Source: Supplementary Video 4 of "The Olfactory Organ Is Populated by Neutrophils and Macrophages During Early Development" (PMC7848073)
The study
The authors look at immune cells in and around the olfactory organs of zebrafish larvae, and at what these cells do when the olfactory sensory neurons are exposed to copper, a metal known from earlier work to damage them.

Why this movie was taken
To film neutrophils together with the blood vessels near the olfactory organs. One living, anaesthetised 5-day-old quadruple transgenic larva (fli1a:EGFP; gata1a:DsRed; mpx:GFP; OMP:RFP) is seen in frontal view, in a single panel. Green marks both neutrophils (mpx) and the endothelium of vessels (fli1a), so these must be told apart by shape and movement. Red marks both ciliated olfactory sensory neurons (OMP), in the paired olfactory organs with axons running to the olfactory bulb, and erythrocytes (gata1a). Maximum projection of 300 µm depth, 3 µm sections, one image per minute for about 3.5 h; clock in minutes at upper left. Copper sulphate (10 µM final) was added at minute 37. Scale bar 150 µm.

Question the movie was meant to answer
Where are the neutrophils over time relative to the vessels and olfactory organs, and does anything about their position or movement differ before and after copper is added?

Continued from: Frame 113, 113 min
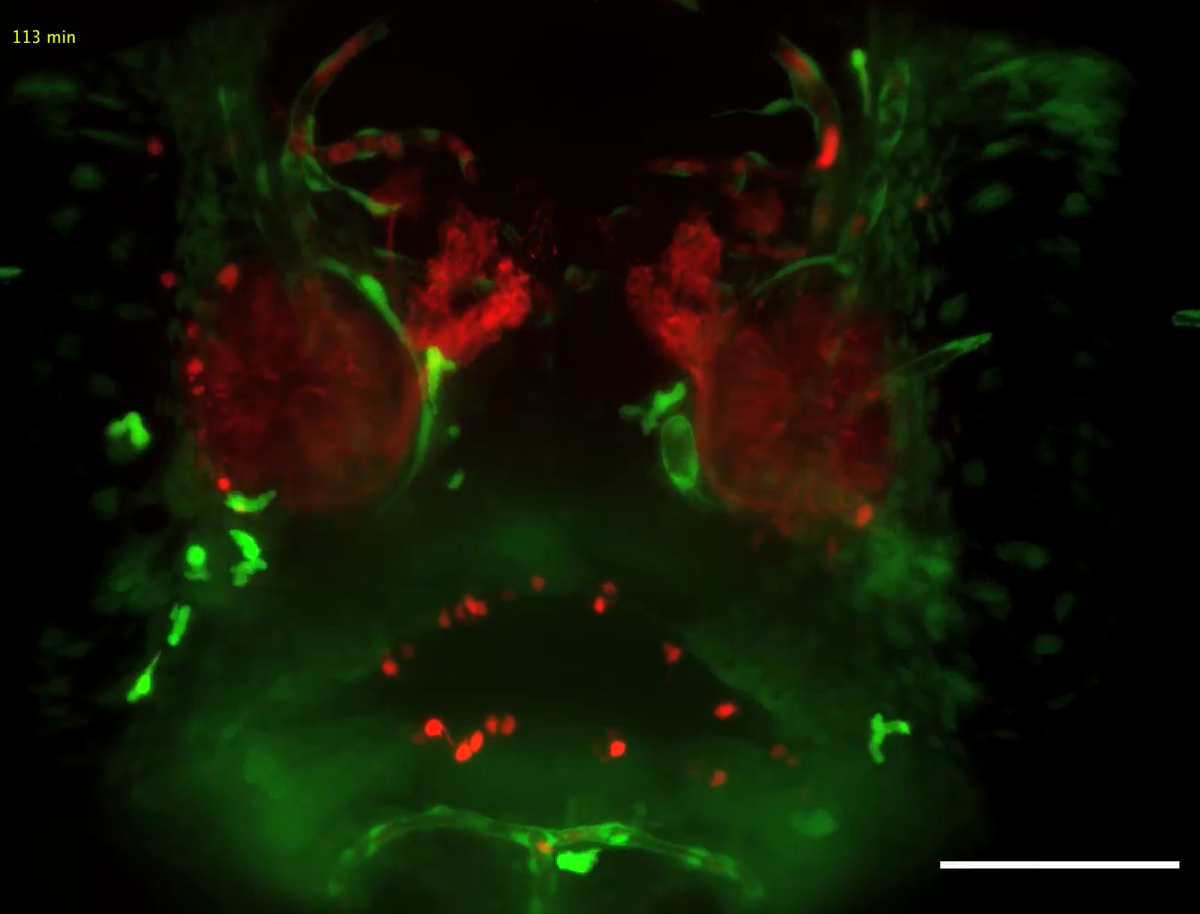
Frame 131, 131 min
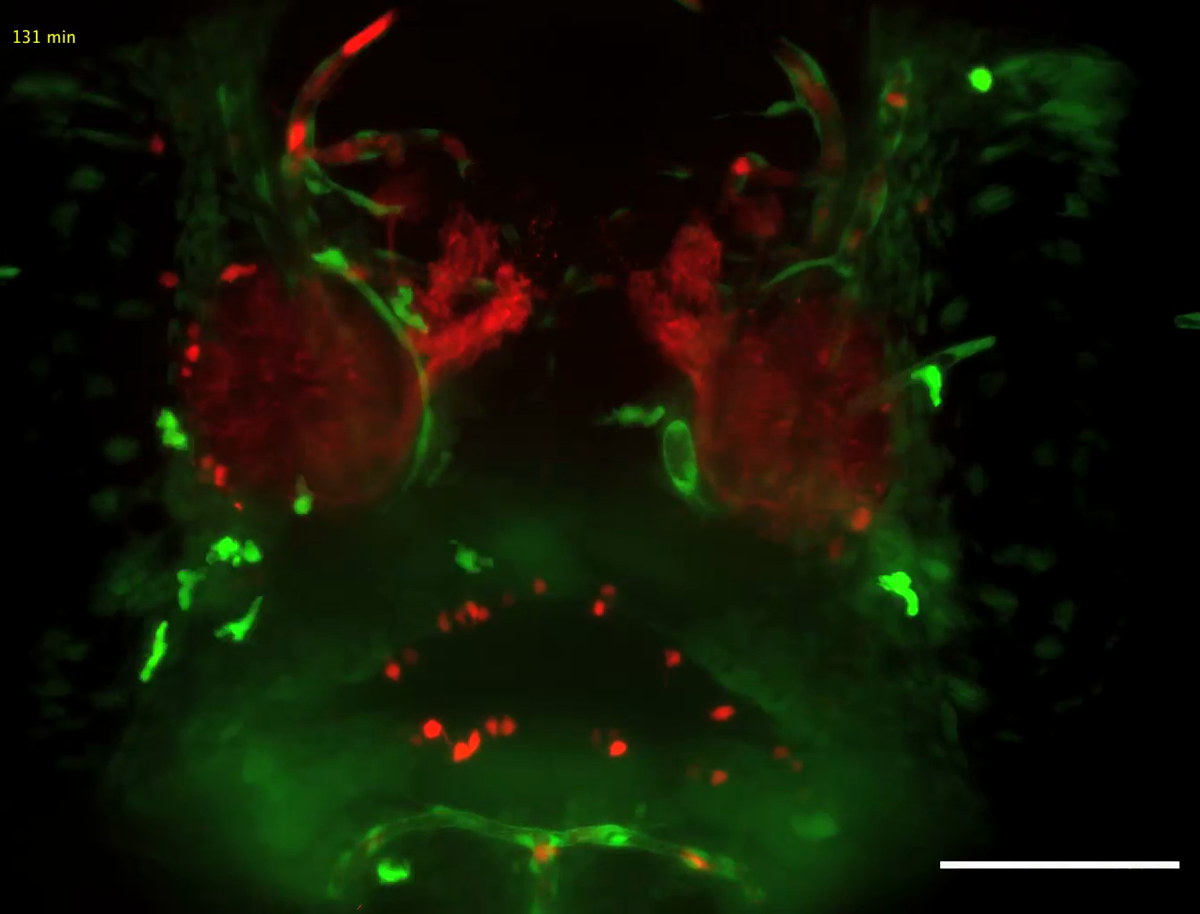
Seventy-six to 94 minutes into copper, neutrophils are still exchanging around both organs, with some lingering and others leaving. At one organ, the neutrophil at the axon exit stays until about 129 min, stretching over the OMP-positive bundle, then the exit clears and a cell lies farther up, between vessel and bulb. The dorsomedial neutrophil slides down to this exit by 120 min, leaving a thin vessel behind; the two meet there, and one climbs back along the vessel by 128 min. A lateral neutrophil dims as it passes over the lower lateral rosette at 117–118 min, then reaches the lower border, where a rounded neutrophil stays from about 122 min, perhaps retained by injured tissue. Others crawl along the lateral edge, and one overlaps a bright round body at its upper end at 123–124 min but moves on, so uptake is not shown.

At the opposite organ, a neutrophil presses against the medial border from 119 to 125 min, then retreats toward the midline. A lateral cell advances from beside the mouth, and another crosses the dorsolateral rosette, dim at 129 min, to the lateral margin.

The neutrophil below the mouth travels along its vessel and then reverses, favouring active crawling over carriage by blood. The axon bundles persist, and entry into either rosette remains unproven.

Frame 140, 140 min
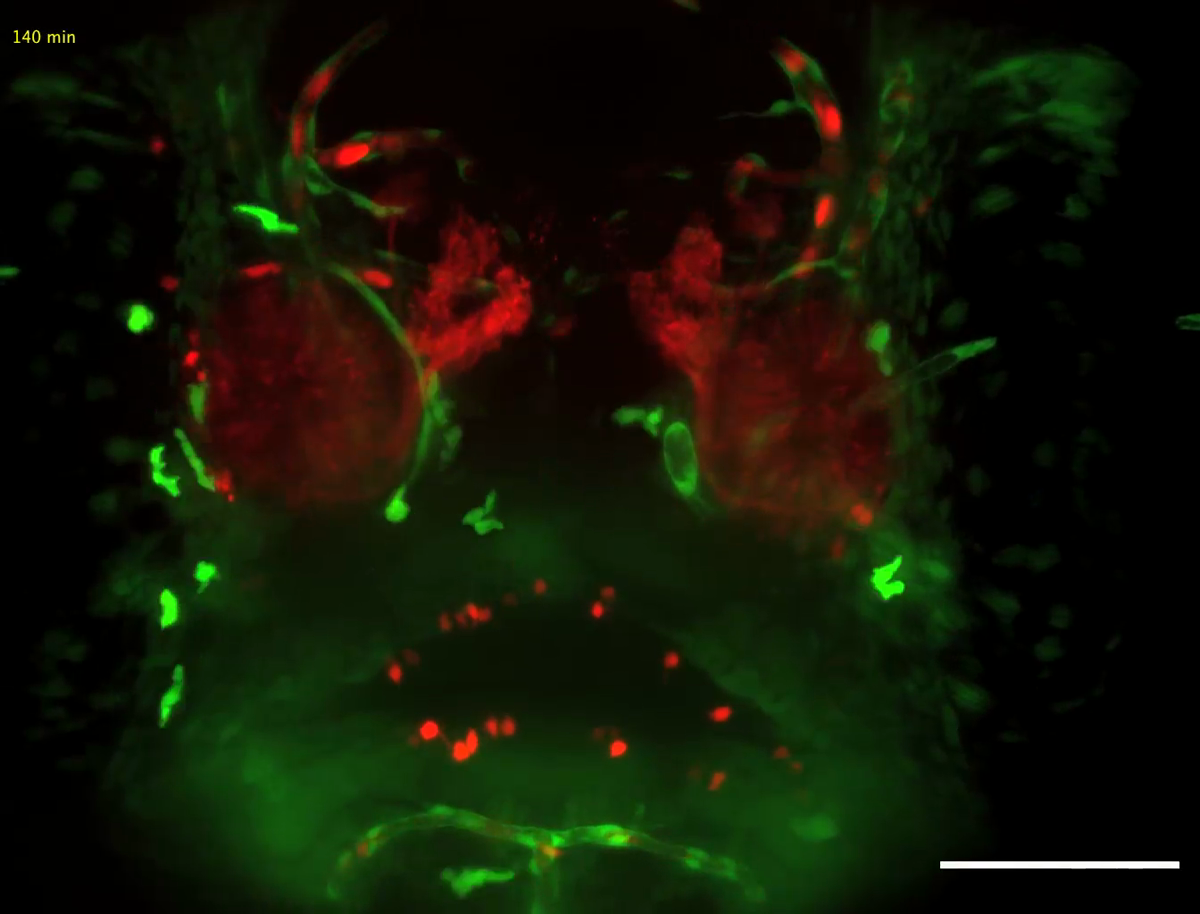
Ninety-four to 103 minutes into copper, neutrophils keep circling the organs' margins, and some now travel as dim shapes across the rosettes. The rounded neutrophil at one rosette's lower border moves over the lower rosette at 132 min and dims, flattens along the border by 135 min, then climbs just inside the lateral edge to mid-height by 140 min. Its dimming suggests a deeper path, within or behind the epithelium. At the opposite organ, a dim neutrophil enters over the dorsal rosette at 138 min and is near its middle by 140 min.

Another neutrophil climbs the first organ's lateral edge at roughly 25 µm/min, then leaves sideways and rounds up. The dorsomedial cell departs dorsally, leaving a thin vessel. The cell near the bulb overlaps the axon terminals, then returns along the bundle to its exit by 139 min, suggesting that renewed local cues may pull it back. A bright, rounded neutrophil stays at the medial vessel's lower end from 137 min, though whether inside or outside is unclear.

At the opposite organ, one neutrophil moves off the lateral margin and one reaches it by 139 min. The axon bundles persist.

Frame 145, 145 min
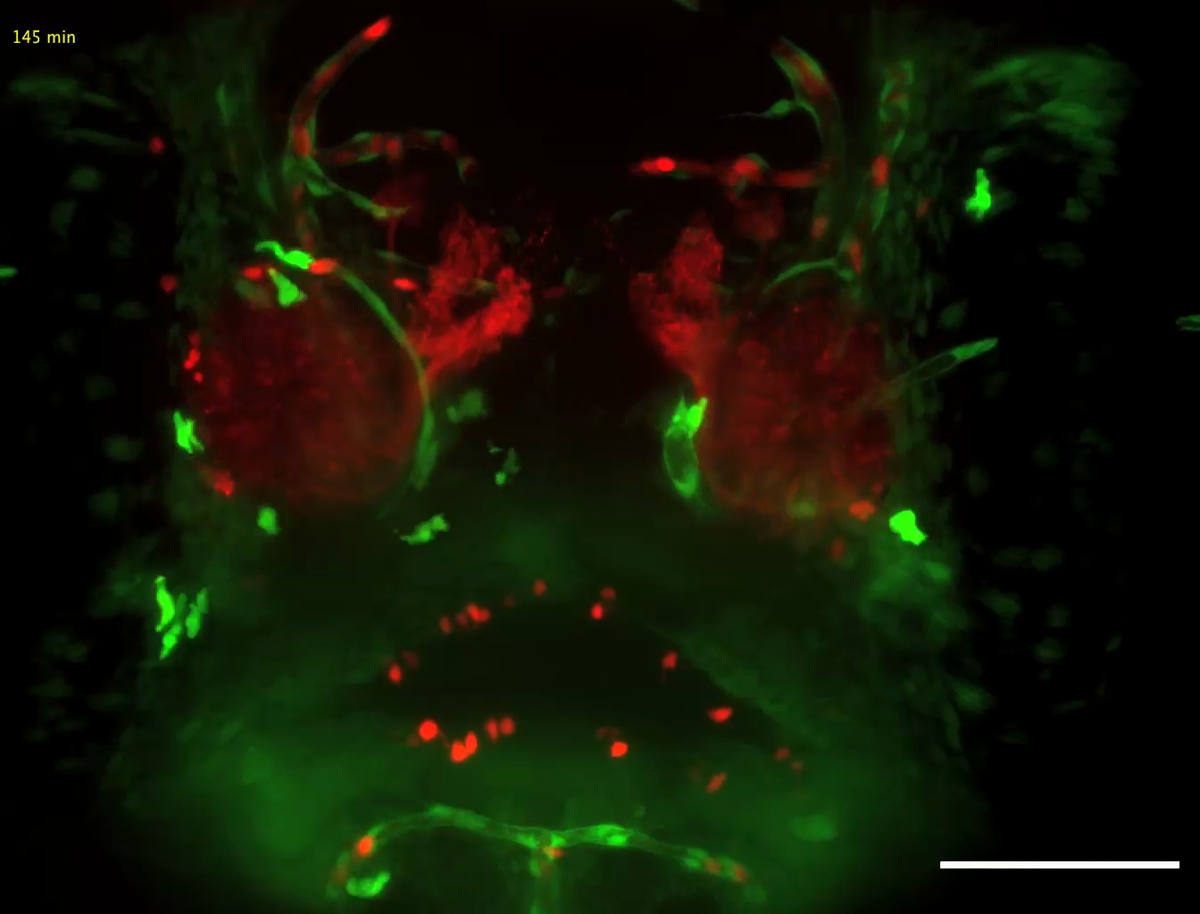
One hundred and three to 108 minutes into copper, neutrophils converge on one organ's dorsolateral border, while contacts elsewhere keep turning over. A rounded lateral neutrophil crawls inward and the dimmer one climbs the organ's edge. By 143 min they appear to line up with the dorsal cell, and by 145 min a cluster sits along the erythrocyte-containing vessel there, with one wedge-shaped cell and one dim cell overlapping the rosette. Shared injury cues or signals between neutrophils could draw them together, but entry remains unproven.

Below this organ, the elongated lateral cell slides along the border, passing over a bright fragment without stopping, then rounds up just beneath it, as another moves onto the lateral edge. The bright cell at the medial vessel's lower end crawls off toward the midline, so it is now clearly outside.

At the opposite organ, the dim neutrophil that entered dorsally continues down to the lower medial rosette at 141 min and lies near its lower border by 143–145 min. It has passed from one side of the organ to the other, within or behind the epithelium. Another neutrophil reaches the axon exit by 142 min, then backs down onto the medial vessel loop. The upper lateral cell apparently leaves dorsally at up to 50 µm/min, unusually fast for crawling, so two cells may be involved. Axon bundles persist.

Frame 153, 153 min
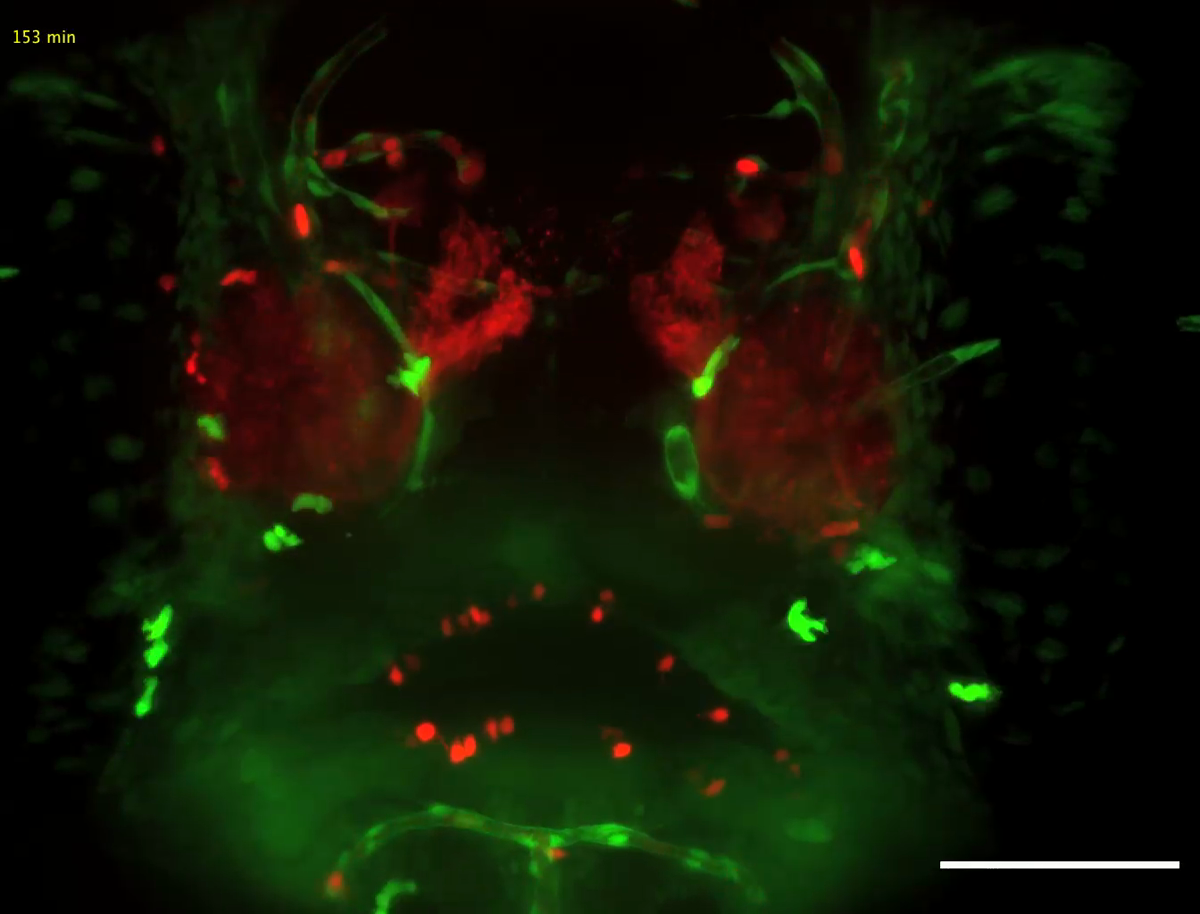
The dorsolateral cluster dissolves within about three minutes, 108 to 116 minutes into copper, so that convergence was brief, but two of its neutrophils move over the rosette rather than away. They appear as dim shapes over the dorsal rosette from 146–147 min and lie over its medial half at 148–153 min, as if crawling deep within or behind the epithelium. A third stretches along the vessel bordering the organ and reaches the axon exit by 152 min, averaging roughly 15 µm/min. This repeats the dorsal route used on the opposite side, probably with the vessel as a track, inside or outside. Another shifts onto that organ's lateral edge, two gather at its lower border, and those near the midline fade from view.

At the opposite organ, a neutrophil shuttles between vessel loop and axon exit, then stretches along the rosette's edge, as if held by local cues. The dim neutrophil that crossed from the dorsal side stays over the lower rosette until 149 min and reaches its border at 150 min. The brighter one just outside by 152 min is a lateral arrival. Two others bypass or leave this organ at 30–40 µm/min, so recruitment stays selective. Axon bundles persist.

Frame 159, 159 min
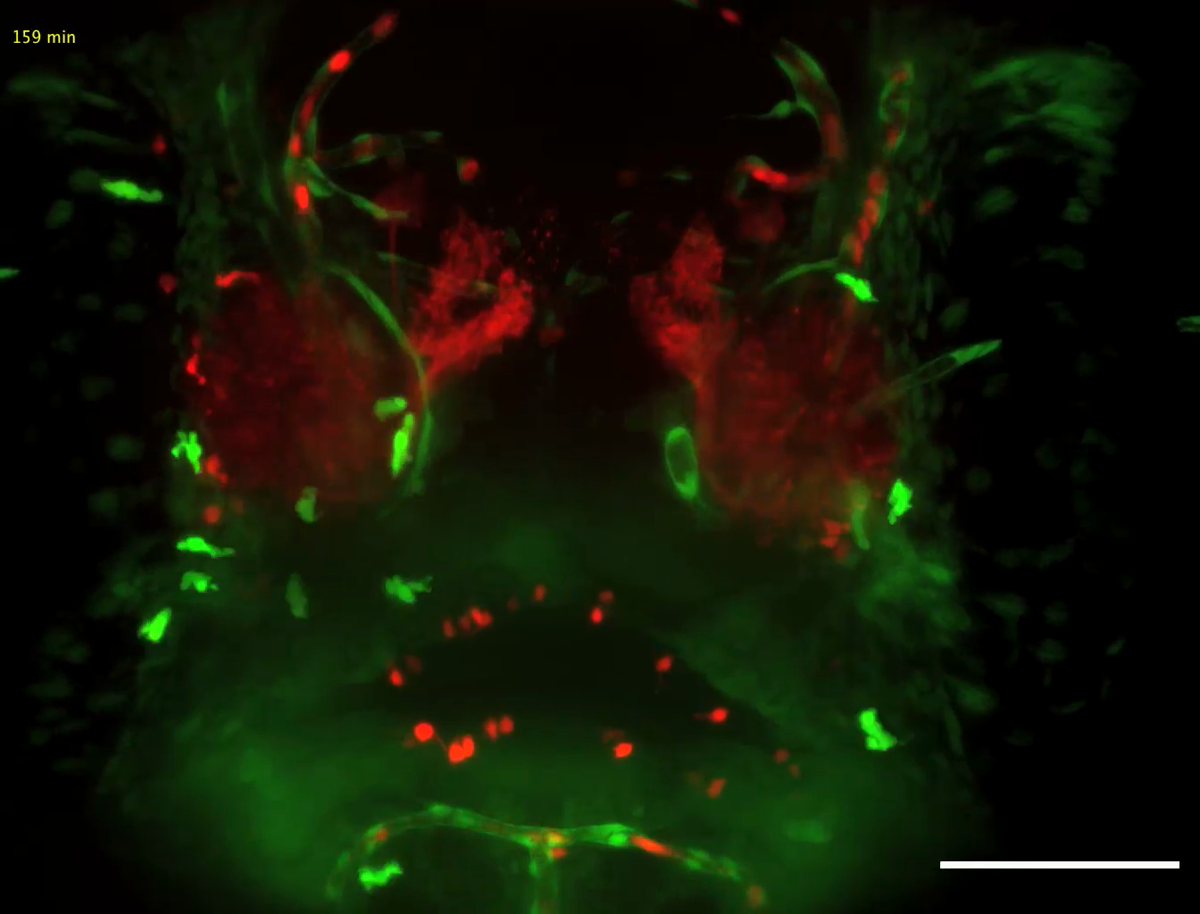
Between 116 and 122 minutes into copper, neutrophils are moving up to both organs while others leave, so occupancy persists through exchange. At one organ, two neutrophils lie over the rosette's medial rim by 155 min. One stretched down from the axon exit; the other is probably one of the dim cells from the rosette's medial half, which brightens beside the exit at 154 min as if coming to the surface. The second dim cell turns back across the dorsal rosette and emerges at the dorsolateral border by 156–157 min. The thin vessel is clearly separate beside the rim, so these cells are outside it, whether within the epithelium or over it. The lateral file on that side advances toward the organ, and another neutrophil appears near the mouth, probably rising from depth.

At the opposite organ, the neutrophil leaves the axon exit and follows the dorsal vessel laterally at roughly 25 µm/min, reversing the earlier inward route. The track therefore works both ways, and retention at the exit is temporary. Below, a lateral neutrophil turns inward and meets another at 158 min. One then climbs the edge, while a dimmer, probably deeper cell overlaps the border. A third stretches away from the organ, then partly turns back. Axon bundles persist.

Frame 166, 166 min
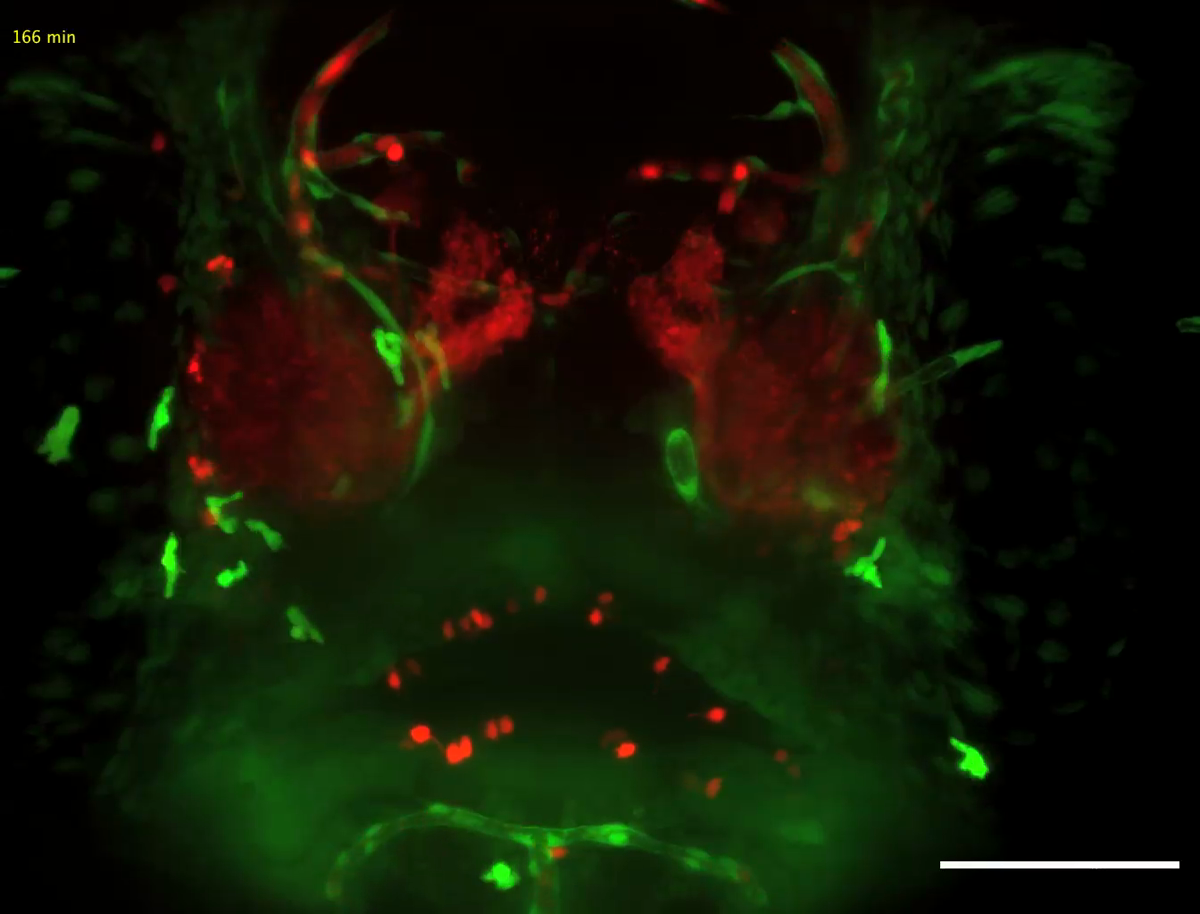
Between 122 and 129 minutes into copper, neutrophils keep trafficking along both organs' margins, and one gives stronger evidence of reaching rosette tissue. At that organ, the dim neutrophil at the lower border moves over the OMP-positive rosette by 160 min, advances to 161 min, then returns to the border by 165 min. Its dimness suggests depth, so it could be within the epithelium or behind it. A dorsal neutrophil stretches down the lateral edge, while the lower lateral one climbs, reverses and drops below the organ.

At the opposite organ, the medial-rim neutrophils climb to the axon exit between 163 and 166 min, at roughly 20 µm/min, as a dimmer cell ascends on the vessel's other side and overlaps the axon bundle. This favours crawling around the vessel rather than inside it, probably toward shared local cues. Below, several neutrophils gather and jostle, but one passes over erythrocytes and leaves laterally.

Others bypass the organs or crawl away, so recruitment remains selective. Axon bundles persist.

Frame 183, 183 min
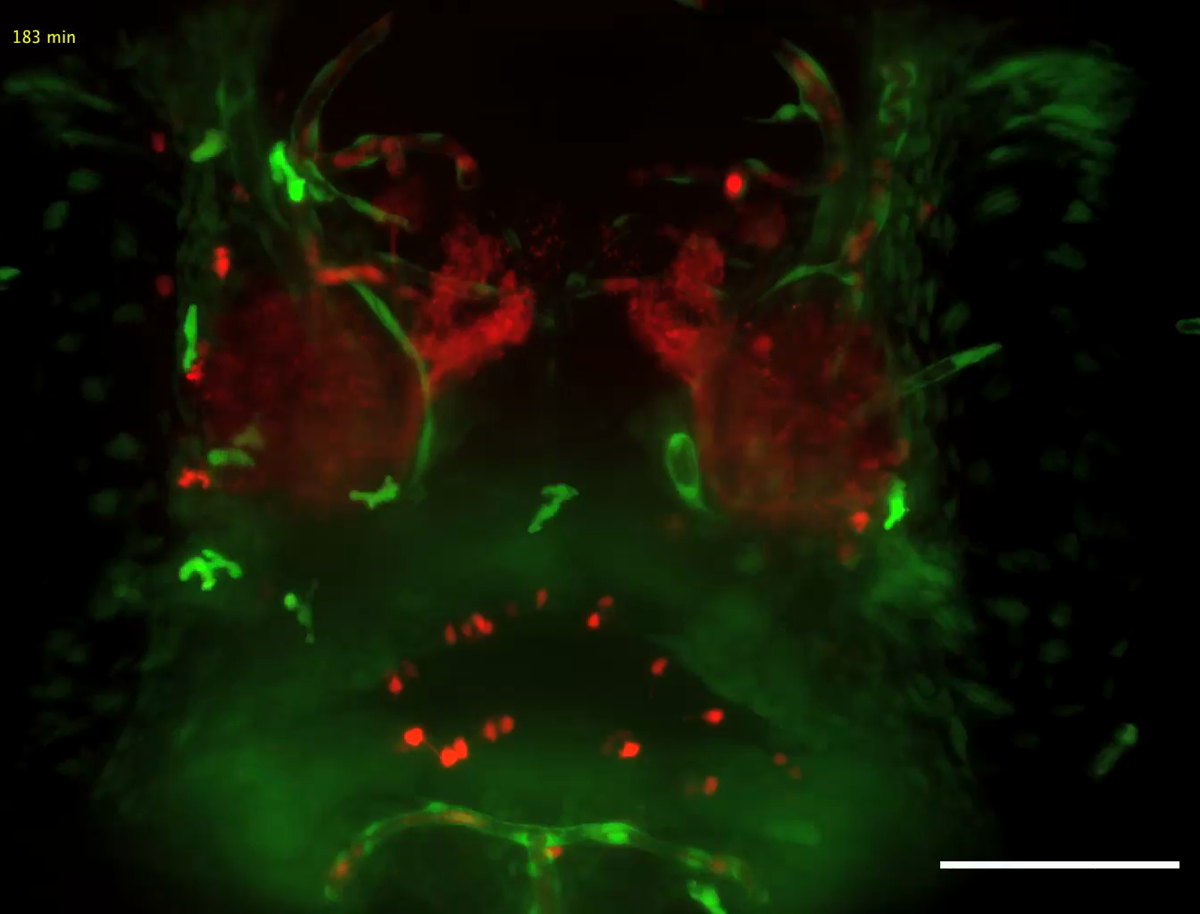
Between 129 and 146 minutes into copper, neutrophils exchange quickly around the first organ, and its axon exit, occupied for much of the exposure, empties. The medial-rim cells spread along the vessel and axon bundle by 172 min, meet at the exit by 174 min, and the last clear body there leaves up the dorsal vessel by about 177 min. Retention there is therefore reversible; local cues may be fading, or the cells may have adapted to them. Two lateral neutrophils climb that organ's edge at about 15 µm/min and pass beyond it, and a cluster forms beside the dorsal vessel by 180 min. Another descends onto the lateral edge by 183 min.

Several cells overlap the lower rosette: two compact bodies at 169 min drop to its border by 172 min, and a dim neutrophil moves in from the lower border at 180 min, lying beside a brighter one over the lower lateral part at 183 min. Depth remains unresolved. One cell leaves below for the midline.

At the opposite organ, the neutrophil on the lateral edge crawls down over the rosette, dimming as it goes, and emerges at the lower margin by 169 min. A neutrophil then stays below the organ, probably the same one, and returns to the lower lateral margin by 183 min. A dim cell over the lower rosette fades by 171 min, so fewer neutrophils remain. Axon bundles persist.

